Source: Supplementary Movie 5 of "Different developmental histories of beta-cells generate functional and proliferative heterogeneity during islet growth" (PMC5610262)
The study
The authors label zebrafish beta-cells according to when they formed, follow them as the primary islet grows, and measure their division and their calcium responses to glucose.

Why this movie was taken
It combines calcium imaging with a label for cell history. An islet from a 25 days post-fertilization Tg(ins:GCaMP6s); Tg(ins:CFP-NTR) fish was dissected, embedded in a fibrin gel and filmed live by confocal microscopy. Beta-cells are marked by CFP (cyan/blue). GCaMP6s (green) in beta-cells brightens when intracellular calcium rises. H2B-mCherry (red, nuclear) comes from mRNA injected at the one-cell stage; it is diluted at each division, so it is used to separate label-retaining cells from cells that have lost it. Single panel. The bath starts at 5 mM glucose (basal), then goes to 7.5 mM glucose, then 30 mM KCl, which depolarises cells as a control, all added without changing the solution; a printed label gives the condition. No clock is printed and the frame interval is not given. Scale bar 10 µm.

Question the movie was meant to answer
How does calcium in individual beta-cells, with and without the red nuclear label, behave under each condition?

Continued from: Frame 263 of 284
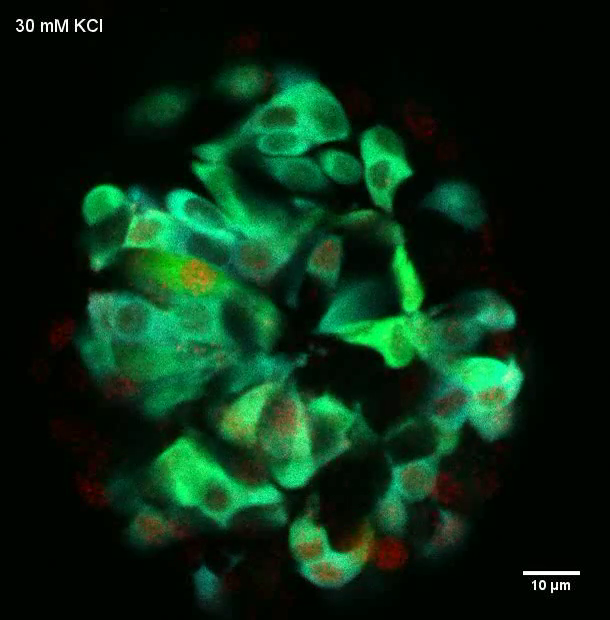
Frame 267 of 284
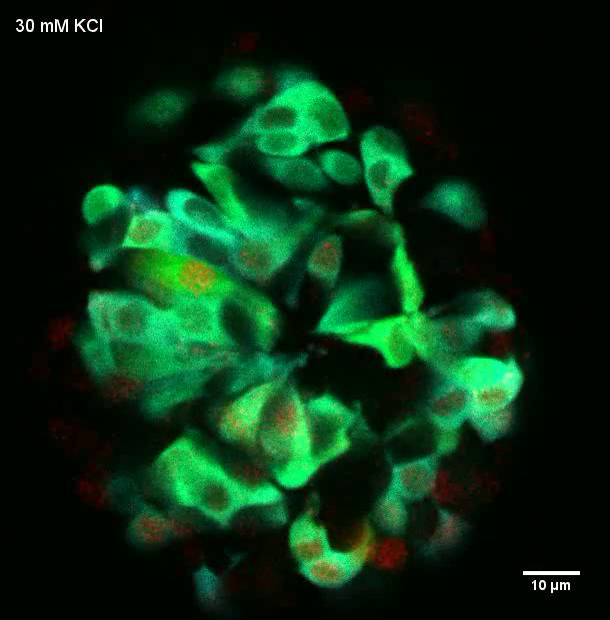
Potassium depolarisation now reaches the beta-cells that lagged, so calcium entry is becoming nearly islet-wide. The row of cells above the large left cell, silent throughout 7.5 mM glucose, brightens smoothly from about frame 260 to 267; the left cell itself, active in glucose, had risen earlier and now barely changes. The isolated upper-right cell keeps shifting from CFP-dominated toward GCaMP6s. For these glucose-silent cells this supports slow potassium access or gradual channel recruitment over absent calcium entry. The H2B-mCherry-labelled lower pair, whose entry was already shown in glucose, remains high in one cell and climbs in the other.

Beside the large labelled cell at the central gap, a curved beta-cell profile and its rounded lower end rise steeply, through half of their increase by about 263, and the labelled cell itself, almost quiet in glucose, brightens too. Contact could help synchronise them, but the shared stimulus suffices.

The elongated early responder and the lower-left cell ease slightly while others rise, which fits calcium-channel inactivation or extrusion catching up. Cells with and without visible nuclear label take part, whereas some right-flank cells still show only modest signal.

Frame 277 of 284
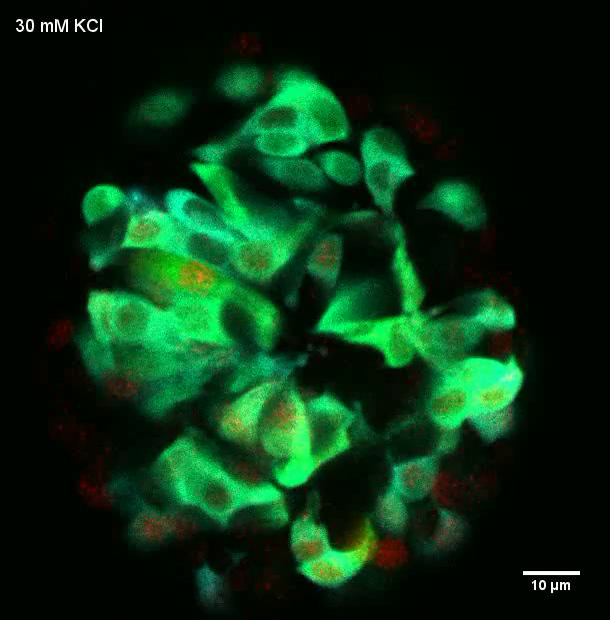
Under sustained KCl the islet shifts from recruitment toward a plateau, with one clear late entry. On the right flank, the labelled beta-cell touching the bright outer cell is still CFP-tinged at frame 267. It climbs through about 270-274 and nearly matches its neighbour's GCaMP6s by 277, so the flank's modest signal was partly delay. Its contact with an active cell would allow gap-junction help, but potassium acting directly is sufficient.

The central tapered cell with the weakly labelled nucleus and the isolated upper-right cell also keep rising, more slowly, while the top cluster holds its high calcium. By contrast, the elongated early responder, the lower-left cell and the profile beside the top cluster ease. Such early-in, early-out behaviour fits calcium-channel inactivation and extrusion under steady depolarisation; the simultaneous rises argue against general bleaching.

Several small cells at the lower right, some labelled, remain CFP-tinged, so weaker calcium entry or lower sensor expression is possible there. Label still does not separate strong from weak KCl responders.

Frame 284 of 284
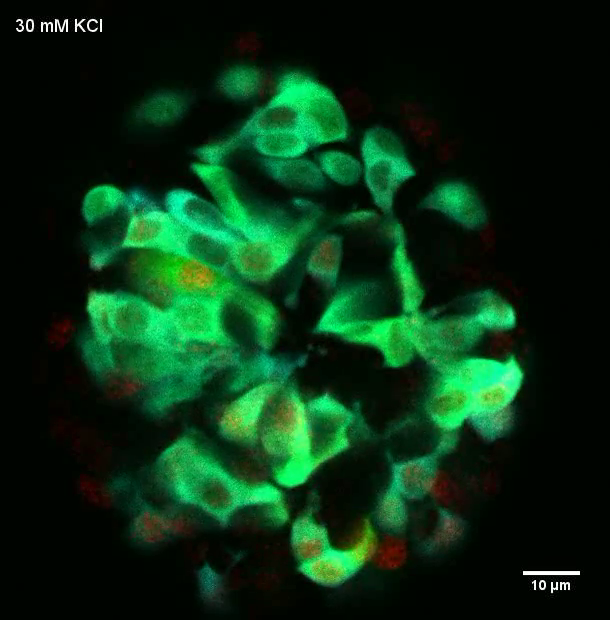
Under sustained KCl the islet has settled into a calcium plateau: from frame 277 to 284 GCaMP6s stays high in nearly all beta-cells, with no clear new onset or shutdown. A few early responders still ease by roughly a tenth, while late joiners, such as the labelled flank cell and the wedge cell under the lower-left beta-cell, still climb. Calcium entry and extrusion are probably near balance. With external potassium raised, reopening K-ATP or calcium-activated potassium channels can no longer fully repolarise a cell, which could explain why the glucose episodes that started and stopped have given way to a shared hold. The brightest cells may be near sensor saturation, hiding small oscillations, and seven frames are too few to exclude slow ones.

The top cluster, mostly silent in 7.5 mM glucose, remains high, so its block in glucose probably lay upstream of calcium entry, unless glucose reached it poorly. The cell at the lower-right edge, active at 5 mM, hardly responds, leaving weak entry or low sensor expression open. Under KCl, response size shows no relation to visible H2B-mCherry. In glucose, responders were more frequent among labelled cells, but label and response were both concentrated in the lower and right islet, so the two cannot be separated in this one plane.

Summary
Beta-cells metabolise glucose to ATP. In vertebrate beta-cells generally, ATP closes K-ATP channels, the membrane depolarises and calcium enters, triggering insulin release; GCaMP6s reports only the calcium step. At 5 mM glucose most cells stayed low, but a lower-right cell fired repeatedly (from frame 17) and the tapered upper cell fired weakly at about 22 and strongly at 43. In 7.5 mM glucose (from frame 51), cells joined one by one around the central gap (76-93), then on the right flank and in the upper left (101-116), and in the labelled lower pair (by 133). Calcium often fell and rose again: the flank paused at about 163-179 and the pair refired at 202-208. Most active cells then fell silent within a few frames of one another (221-227). Most of the top cluster never fired. KCl, shown on the label from frame 251, bypassed metabolism and recruited nearly all cells gradually, including that cluster (258-263). Early responders eased while late ones rose, and calcium held a plateau by 277-284.

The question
The movie answers this partly. At 5 mM, two cells fired spontaneously, one carrying some H2B-mCherry. At 7.5 mM, among 38 beta-cell nuclei that could be scored in this plane, 13 of 24 with detectable label responded and 3 of 14 without; the split shifts with the threshold (12 of 23 against 4 of 15) and is not significant by count. Response size rises weakly with label (rank correlation 0.40). This leans toward label-retaining cells responding more readily, but both label and response were concentrated in the lower and right islet, and the association disappears once position is allowed for (0.05). Exceptions go both ways: the most strongly labelled cell stayed silent in glucose, while the round, third, wedge-shaped and large left cells, with little label, responded strongly. Under KCl, label and response size were unrelated. Label loss could mean more division or later birth from dividing progenitors, which this label cannot tell apart. More islets and planes are needed.

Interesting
1. Several beta-cells silent in glucose, including the lower-left cell, the triangular cell beside the gap, the row above the large left cell and the top cluster, responded strongly to KCl (frames 252-267). Their block probably lies in metabolism or K-ATP closure, unless glucose reached them poorly. The elongated cell is not one of them: it fired at 103-135 and again in KCl. I am fairly sure of the pattern, less of the cause. A glucose ramp, ATP sensor and K-ATP blocker such as tolbutamide would test it.

2. The flank and lower pair paused and refired as local groups (181-184, 197-208), and many distant cells stopped together (221-227). Gap junctions are the usual explanation in mammals, but isolated zebrafish islets have been found poorly coupled (PMC6300091, PMC6546968), while coordinated beta-cell activity is seen in living larvae (PMC9007585). Weak local coupling, a diffusible islet signal or matched rhythms all remain possible. Confidence in the timing is high, in the cause low. Timed volumetric imaging, gap-junction block and single-cell photostimulation would separate these.

3. The CFP-poor cell with the strongest nuclear label gained GCaMP6s in KCl (253-270) without any glucose response. It may be a little-divided beta-cell with low insulin-promoter activity. Confidence is low to moderate, since overlapping cells could contribute. A z-stack, then insulin and other hormone staining of the same cell, would test its identity.

